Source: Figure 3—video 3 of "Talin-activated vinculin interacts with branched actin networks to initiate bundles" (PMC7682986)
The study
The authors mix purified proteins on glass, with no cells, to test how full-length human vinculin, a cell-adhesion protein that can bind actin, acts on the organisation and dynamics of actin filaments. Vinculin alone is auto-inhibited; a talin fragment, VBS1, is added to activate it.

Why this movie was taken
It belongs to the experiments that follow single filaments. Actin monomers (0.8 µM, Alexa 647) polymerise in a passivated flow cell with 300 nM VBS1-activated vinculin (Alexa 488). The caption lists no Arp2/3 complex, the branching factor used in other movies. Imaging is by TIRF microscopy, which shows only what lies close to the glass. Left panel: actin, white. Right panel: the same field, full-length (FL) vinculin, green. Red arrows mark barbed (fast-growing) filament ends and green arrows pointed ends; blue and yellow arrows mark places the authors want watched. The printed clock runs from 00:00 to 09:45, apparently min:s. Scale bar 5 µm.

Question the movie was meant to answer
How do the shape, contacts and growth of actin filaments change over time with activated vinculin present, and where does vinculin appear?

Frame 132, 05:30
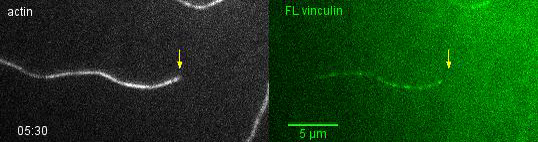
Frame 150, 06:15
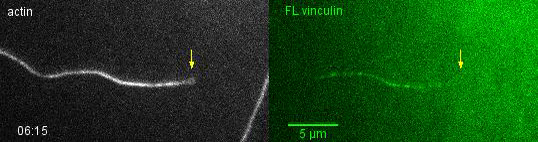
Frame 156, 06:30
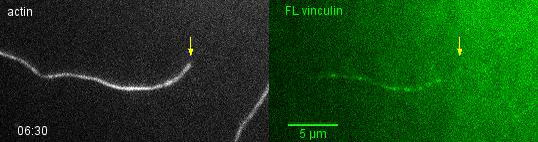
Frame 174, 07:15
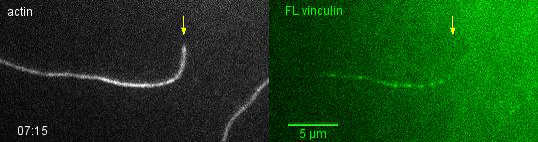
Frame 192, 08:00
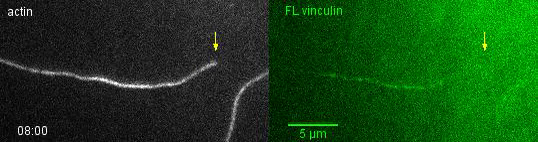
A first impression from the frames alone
Vinculin keeps the boundaries of the original filament while newer actin stays nearly bare for minutes. The vinculin signal starts near the original pointed end and stops near the former loop end from 05:15 to 09:45, while actin grows about 7 µm past it and the bundle thickens. The original overhang also stays near background from 01:30, and at 06:00-09:45 it is still nearly bare where a second strand has joined it. So neither strand pairing nor a delay of a few minutes predicts where vinculin sits. Inference: vinculin loaded early and exchanges little, active vinculin became scarce, or the old and new lattice differ in nucleotide or conformation. With 300 nM vinculin added, persistent bareness is not explained by the background.

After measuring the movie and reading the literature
Vinculin stays on old actin, sparse on new
On one filament followed in a test-tube movie, vinculin keeps an almost fixed pattern on actin made before filming for about eight minutes, while actin made during the movie carries only about a fifth as much vinculin, for reasons the movie does not settle.

The decisive tests, bleaching vinculin or adding fresh activated vinculin late, are not in any movie, so mechanism remains untested. What follows is 1 filament in 1 movie.

The paper says activated vinculin coats actin with no detectable lag. Here a filament folds into a hairpin, zips, breaks at the loop and regrows, putting old and new actin in one field with vinculin nominally present.

The core observation holds. Flat-fielded vinculin is 2.18 +- 0.04 on the old bundle, 0.18 +- 0.07 on the new right end and 0.50 +- 0.06 on the doubled left overhang; masking arrows gives 2.19 and 0.17 for the first two. Both new-grown stretches, 2 of 2, carry roughly a fifth of the old vinculin per actin. The right end grows about 7 um without filling in. The old pattern largely persists: 87-96% of its mean remains over about 8 minutes, although its brightest spot declines.

Two parts need narrowing. First, strands added alongside older actin gain less vinculin than expected in 3 of 5 windows; the other 2 are compatible with ordinary coating. Pairing is therefore not sufficient to restore old levels, but partial gain is possible. Second, the coat does not mark the whole original filament: at 01:15 the pointed-side arm is coated and the younger arm sparse, in the one loop frame whose numbers are usable.

The best account, about even odds, is early loading, slow net exchange and a later fall in competent vinculin. Persistence and poor new actin are seen; exchange and supply are inferred. Fast tip growth suggests little actin has been consumed, which argues against titration, roughly. Lattice age is the main rival. Neither the overhang nor the loop arms gain vinculin over minutes, which speaks against it, but a very slow change is not excluded.

In the branched-network movie young actin has lower vinculin per actin than old at matched brightness in 13 of 13 time points, by only about 1.1-1.8 fold. Both leading accounts predict this. Youngest-actin values fall with time in section 2, not steadily in section 1. Two other movies cannot test it.

The nearest known result is the paper's own wash-out: vinculin stays on old bundles while new actin grows naked once soluble vinculin is gone. New is the same split, in one filament, without wash-out. It limits a general no-lag claim, perhaps for an ordinary reason such as lost activity.

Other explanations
1. Older lattice (nucleotide or slow conformational state) preferred, about 0.2. For: coating rises toward the pointed side (one usable frame) and V/A rises with age at matched brightness in 13 of 13 time points in fig3-video2, which this predicts as well as the best account does. Against: overhang actin up to about 8 min old does not gain (-0.021 +- 0.030 per min) and loop arms do not gain; young actin is decorated within about a minute elsewhere.
2. Annealing of an early coated filament to a later bare one, about 0.1. For: 27 um at 1.5 um/min needs about 18 min. Against: no join is seen; not testable here.
3. Pairing raises binding, about 0.08. For: two of five windows gain vinculin with actin; the left overhang rises 0.18 to 0.48. Against: one single loop arm is coated at 01:15, and the paired overhang still has a quarter of old V/A.
4. TIRF height, illumination, bleaching or display, about 0.05. Against: flat-fielded differences are 4-6 fold; saturation is negligible; local vinculin background does not fall (72.8 to 85-88); bleaching would dim old vinculin.
About 0.07 is left for causes not listed.

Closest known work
Nearest, opened: PMC7682986 (source). Same: vinculin persists on old bundles while new actin grows naked. Differs: soluble vinculin had been removed there. What is left as new: in one filament, the same old/new split with vinculin nominally present at 300 nM, at odds with a general no-lag statement.
PMC11101845 (opened in passages): MISP prefers ADP/aged actin and pointed-end regions; dwell 10.7 s on ADP versus 6.8 s on ADP-Pi filaments. Same old-over-new pattern, different protein, nucleotide-based.
PMC11532549 (opened in passages): immobilised talin-vinculin complexes nucleate, cap and can stay near pointed ends or on sides; no retained coat versus bare new growth in the passages read.
PMC11506546 (opening of abstract in search only): tropomyosin clusters on filaments.
Six searches returned no report of birth-time-dependent vinculin coating.

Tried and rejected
Rejected as sole causes: misregistration (offset scan noisy, mostly within 3 px), off-filament background, saturation, loss of background fluorescence, arrow graphics (masked), edge and brightness bias in fig3-video2 (ridge pixels at matched actin).
Results against or limiting my reading: my first version said added strands bring no detectable vinculin; a check narrows this to 3 of 5 windows. The brightest spot declines. Section 1 of fig3-video2 lacks a steady fall. Other filaments in the field differ: lower-right single filament V/A 0.02-0.09, upper-right 0.07-0.09; their actin age is unknown. A step-fit of strand fronts gave 0.97 and 0.43 um/min and unstable positions, so no front speed is claimed. Local off-filament controls in a check range from -0.18 to 0.36, so small gains are uncertain. Loop-arm values at 01:30-01:45 are disturbed by arrows.

